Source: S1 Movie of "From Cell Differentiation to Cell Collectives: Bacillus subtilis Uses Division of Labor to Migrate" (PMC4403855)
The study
The authors grow colonies of the soil bacterium Bacillus subtilis (non-domesticated strain NCIB3610 and mutants derived from it) on MSggN, a medium solidified with 0.6% agarose on which cells cannot swim or swarm with flagella. They examine which cell types and cell arrangements are involved in colony growth over the surface.

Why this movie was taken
Still images showed large filamentous loops at the colony edge in the second growth period, when petal-shaped outgrowths form. The loops consist of what the authors call van Gogh bundles: many chains of cells lying side by side. This time-lapse follows one region of the edge on an upright microscope for 3 h, one image every 10 min. It is a single greyscale panel with no fluorescent marker, clock, scale bar or labels; some frames in the file are repeats. The caption does not give the strain (probably wild type), the magnification or the colony age, and the side on which the colony centre lies is not marked.

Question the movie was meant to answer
What, if anything, happens to the shape and position of the filamentous loops at the colony edge over time?

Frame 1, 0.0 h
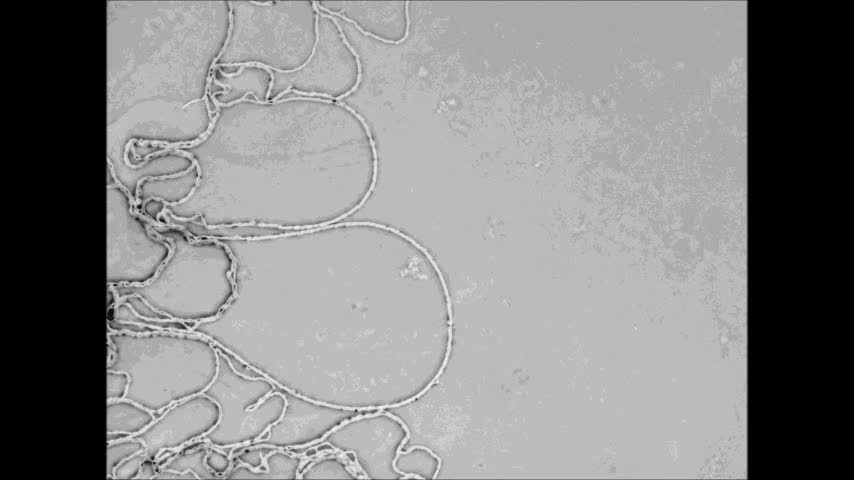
The colony edge is built from long bundles of *B. subtilis* cells, thrown into loops that reach onto apparently uncolonised agarose. In other work on this species, matrix-producing cells fail to separate after division and form chains, extracellular polysaccharide and TasA fibres help hold cells together, and the surfactant surfactin eases spreading. Flagella are no help on this medium, so any advance must come from growth, sliding or wetting. If cells all along a bundle elongate while its ends are held, the added length must bow outward or buckle. The movie tests whether the loops do push out, and whether they keep their shape.

For now, two large loops lead, with smooth, rounded fronts as expected of a stiff elastic filament bending under compression, though one image cannot show force or movement. Their arms run back to a knotted network that probably lies toward the colony centre, and the neighbouring arms of the two loops lie side by side, possibly held by matrix or by capillary forces. Smaller, more crumpled loops sit nearer the knots, where bundles split and rejoin, consistent with several strands per bundle. No cells are resolved inside the large loops, so the frontier appears to be mostly filament enclosing bare surface.

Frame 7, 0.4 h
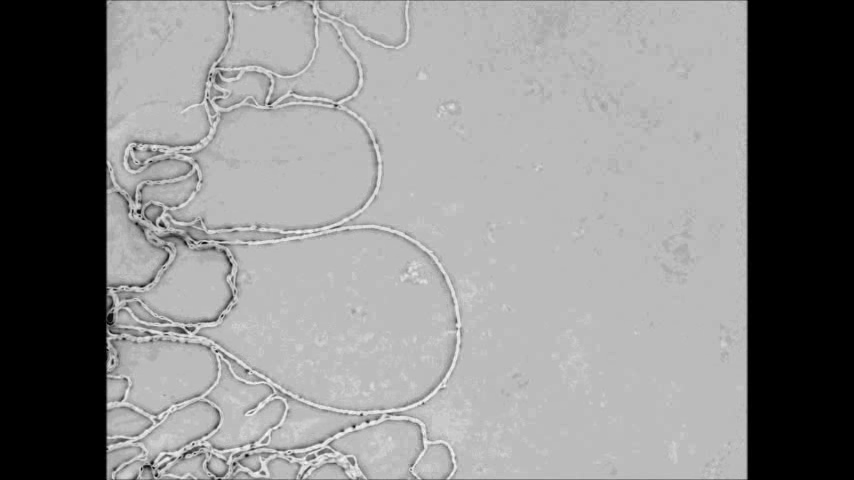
The loops are pushing outward over the agarose while their bases stay put, as expected if bundles lengthen between anchored ends. Measured against fixed specks on the surface, since the whole view drifts slightly, the larger loop's front has advanced a little and the upper one less. The folded loop beyond the larger loop's far arm has moved most, swinging outward and opening up. The knotted network has barely changed.

Small marks on the larger loop's front travel outward with it, so existing cells are being carried forward rather than new cells simply being added ahead. A patch of debris inside the loop stays where it was, so the bundle slides over the surface without dragging it along. Both large fronts stay smooth and unbroken.

Cell elongation along the chains is the likely source of the added length, probably with surfactin and matrix easing sliding, but individual divisions are not resolved. Length fed in from the arms could contribute. The fading mottling ahead is probably uneven illumination or compression, not a spreading film.

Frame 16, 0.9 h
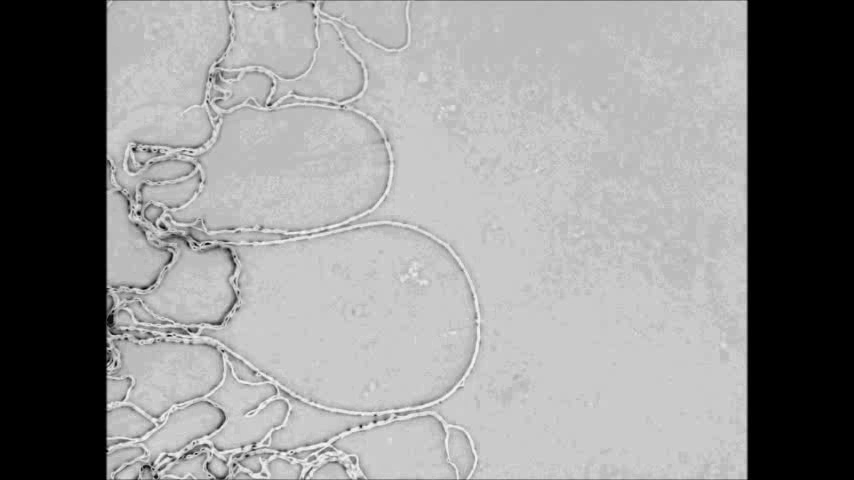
The larger loop keeps pushing outward at a fairly even pace, as expected of sustained cell elongation rather than a sudden release of stored bending. The upper loop follows more slowly, and the folded loop beside the larger one advances about as far as the leader. The knotted bases hardly move, though the small crumpled loop behind the larger one bows out slightly and its kinks deepen.

A short streak just behind the larger loop's front has stayed in place with the debris as the bundle moved away, so the bundle slides over the surface. By contrast, a bright knot and a small spur are carried forward on the bundle. The stretch between them has lengthened by about 5%, and a much longer stretch of the same loop by a similar fraction. The bundle is therefore lengthening along its free part, not just being paid out from its base. Cell elongation within the chains would do this; strands slipping past one another could too.

The larger loop has advanced far more than it has widened, and its sides now lie against both neighbours over longer stretches. Neighbouring bundles probably limit sideways bulging, directing added length toward open agarose; matrix or capillary adhesion may hold the contacts together.

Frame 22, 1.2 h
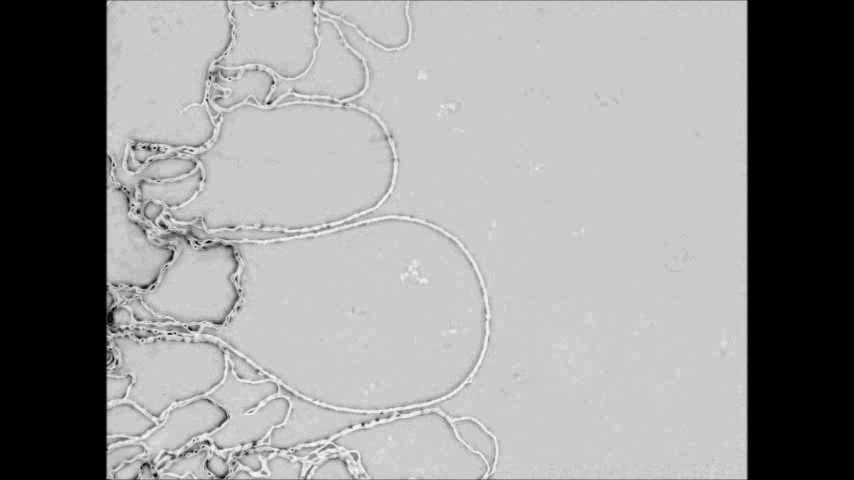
The colony edge now moves in two ways. The larger loop keeps creeping outward, its front advancing about twice as far as the upper loop's while its bases stay nearly fixed, as expected if cells in the bundle keep elongating. The bundle does not visibly thin as the loop enlarges, which favours added cell mass over strands slipping past one another, though such slippage may be too small to see.

The folded loop beside it behaves differently. It moves only slightly at first, then lurches outward late in the interval and overtakes the leader, while its inner strand swings toward its outer one. Growth alone should not speed up so abruptly, so this loop was probably held by adhesion or a fold and then released stored bending. Its far end lies outside the view, so a push from there is possible too.

The larger loop's upper shoulder has also shifted toward the upper loop, with their arms still side by side, so the loops probably influence each other's shape.

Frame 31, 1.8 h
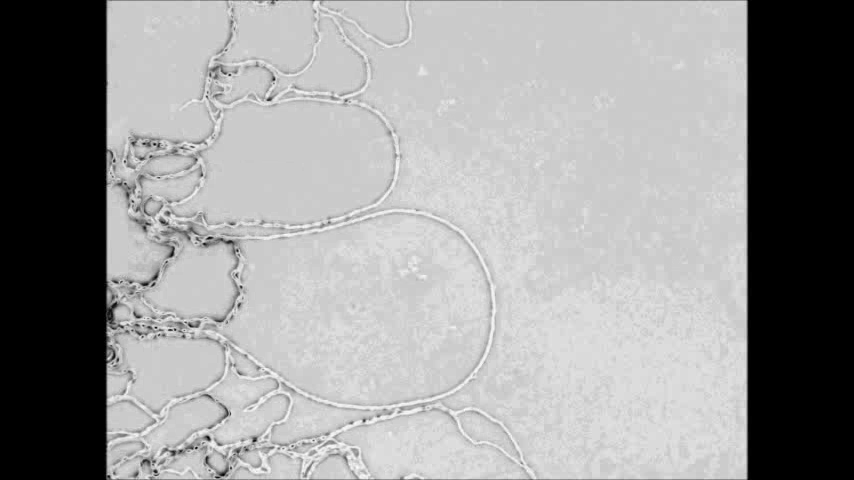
The folded loop is opening out into a new leading outgrowth while the two large loops creep forward. Its paired strands swing outward and now run obliquely across the agarose, past the larger loop's front, with the slender gap between them drawn out. I called its earlier lurch a release of stored bending, but the sweep has continued over several images before slowing, so a single snap cannot be the whole story. Probably cells keep elongating in the part beyond the view and push or unfold this stretch.

The larger loop's front moves farther from the stationary debris it encloses, but more slowly than before, and the upper loop's advances about a third as much. Both stay smooth and unbroken. Nearer the knots the bundles behave differently. The crumpled bundle behind the larger loop stays almost in place while its kinks sharpen, and the base of the upper loop's arm bends into a clear V. These bundles are probably held by neighbours or adhesion, so added length goes into buckling, since a constrained filament buckles into shorter waves than a free one.

The mottling ahead comes and goes between images, so it is not evidence of a spreading film.

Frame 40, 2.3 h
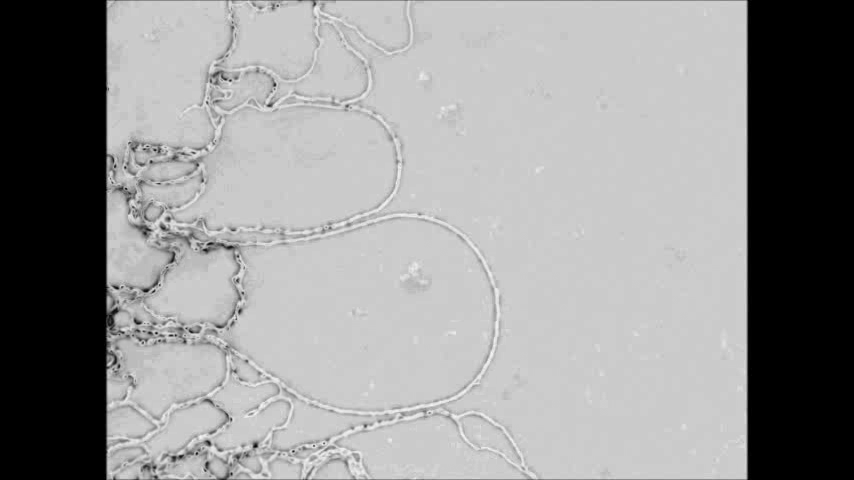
The colony edge has settled back to slow creep, led by the larger loop. Measured against its stationary debris, that loop's front moves a little farther out, and the spur on its flank is carried along, so the existing bundle is still sliding forward, probably as its cells elongate. The upper loop gains still less. Both keep smooth, unbroken fronts, while the knotted bases and crumpled bundle hold their places.

The folded loop has almost stopped: once the drift of the view is allowed for, its paired strands and the gap between them barely change. Its earlier sweep was therefore an episode, which weakens my suggestion of a steady push from cells beyond the view and favours a temporary unfolding that has now largely run its course, or new contact or adhesion outside the view.

The large loops' arms look more beaded near their bases. The upper loop's arm now bends through two steep kinks, and the larger loop's neighbouring arm, straight at 1.8 h, has begun to ripple. Because the bundles themselves are displaced sideways, a focus shift alone cannot explain this, although the debris has changed contrast too. Constrained growth is probably buckling the arms there while the free fronts slow.

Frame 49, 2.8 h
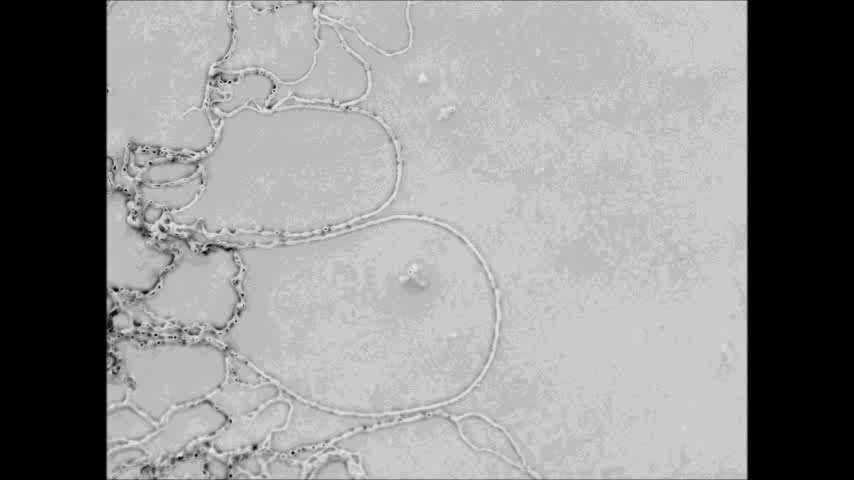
The loops have almost stopped advancing. The larger loop's front gains only a trace relative to the debris, far less than in the previous half hour, and the upper loop's front is still within measurement error. The folded loop keeps its paired strands, and marks along the larger loop's free front no longer move apart, so that stretch has nearly stopped lengthening. These are new images rather than repeats, because the view itself has shifted between them, so the near-standstill belongs to the colony edge.

The movie cannot say why. Cells at the edge could be elongating more slowly, through local nutrient shortage or drying during imaging, or friction and adhesion could now balance the push. The kinks in the upper loop's arm stay much the same, while the larger loop's arm looks slightly wavier near its base, so a little growth may still be going into buckling. That difference is small, and the bundles have lost contrast, so I give it low weight. What the movie supports is that intact, smooth loops slid outward from nearly fixed bases and then slowed almost to rest, most likely driven by cell elongation within the bundles.

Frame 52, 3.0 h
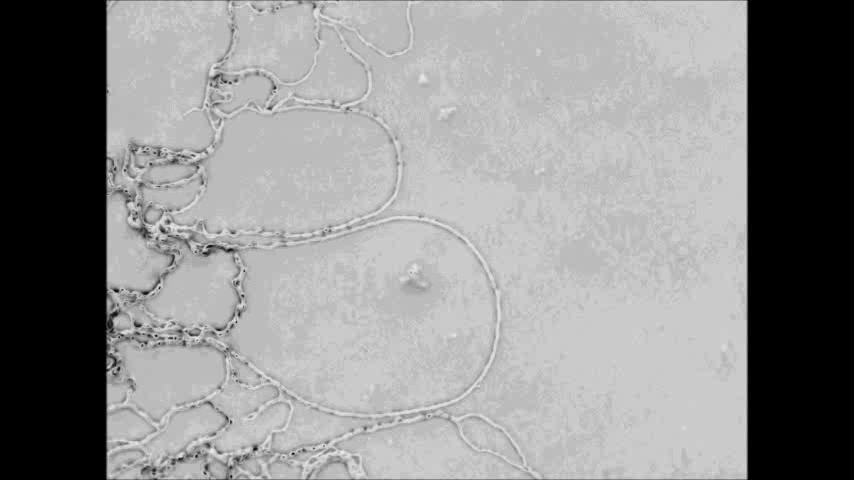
The bundles show no clear growth or sliding over this last step. Both large loops keep their fronts, any gain by the larger one being within measurement error. The folded loop keeps its paired strands, and the kinks near the knotted bases sit in the same places relative to the enclosed debris. The view has shifted slightly, so this is a new image and the stillness is real, continuing the near-halt of the previous interval. One step of about ten minutes cannot tell slow growth from none, so it does not show that the cells have stopped elongating.

The movie's answer rests on the earlier images: the loops pushed outward as intact, smooth bundles from nearly fixed bases, the larger one fastest in the first hour and then ever more slowly, the folded one in a burst. Marks on the larger loop drew apart as it advanced, so the bundle itself lengthened along its free part, and cell elongation within bonded chains remains the likeliest drive. Proving it would need resolved cells, and mutants lacking matrix or surfactin would test what holds the bundles together and lets them slide.

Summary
*B. subtilis* chains, probably held together by matrix, form bundles anchored in a knotted network. If their cells elongate between held points, the bundles must bow outward or buckle. At 0.0 h two smooth loops already led the edge. By 0.9 h the larger had slid well past the stationary debris it encloses, carrying its flank spur along, while the upper loop gained about half as much. From about 0.9 to 1.8 h the folded loop swept outward, drawing out its paired strands, and then nearly stopped. The large loops also slowed: most of their advance came before 0.9 h, roughly half as much followed by 1.8 h, and little after that. The slowing is real, because each image is held equally long in the file and the late images are new ones. The knotted bases stayed put but became increasingly crumpled. By 2.8 to 3.0 h the edge was almost at rest. Marks on the larger loop moved apart as it advanced, so the bundle lengthened along its free part. Cell elongation is the likeliest drive, but neither it nor surfactin's role was seen directly.

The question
The loops move outward over the agarose and enlarge without breaking, while their bases stay nearly fixed. The larger and upper loops keep smooth, rounded fronts and lengthen outward more than they widen. The folded loop changes shape strongly, opening into an oblique outgrowth that leaves the view. The movie answers the question about shape and position clearly: comparing 0.0, 0.9 and 1.8 h shows it best, 2.3 h adds a little slow creep, and 2.8 and 3.0 h show that the advance has almost halted. The cause is answered only partly, because cells, divisions and forces are not resolved, and one region without mutants cannot show which cell products are needed.

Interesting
1. Marks along the larger loop separate by only about 15% in total, by similar fractions on short and long stretches, and almost all before about 2.2 h. Even at its fastest the bundle would need roughly six to seven hours to double, far longer than freely growing cells. Elongation may be slow, or growth may go into hidden folds or extra strands, though the front does not visibly thicken. The size and spread of the gain are fairly secure, its cause is not. Sparse fluorescent labelling and tracking of cells along the bundle would separate these.

2. Bundles near the bases become kinked while the front slows. The upper loop's arm, nearly straight at 0.0 h, bends into steep kinks by 2.3 h, and the larger loop's arm begins to ripple then. Growth may be turning into buckling where bundles are confined; in other work, friction with the agar localises buckling of growing *B. subtilis* chains [PMC6533293]. Confidence in the kinking is moderate to good, because the bundles themselves are displaced sideways, although contrast also drifts. Focal stacks, and cutting an arm by laser to test for stored compression, would help.

3. Close contacts between neighbouring loops extend outward as the loops advance, almost like a zipper, although a thin gap opens between the arms of the two large loops, so they need not be glued together. Adhesion or capillarity could align bundles and steer growth outward, though simple crowding could too. The lengthening is fairly clear, the mechanism uncertain. Matrix mutants, altered surface wetness and micromanipulation of paired arms could test it.

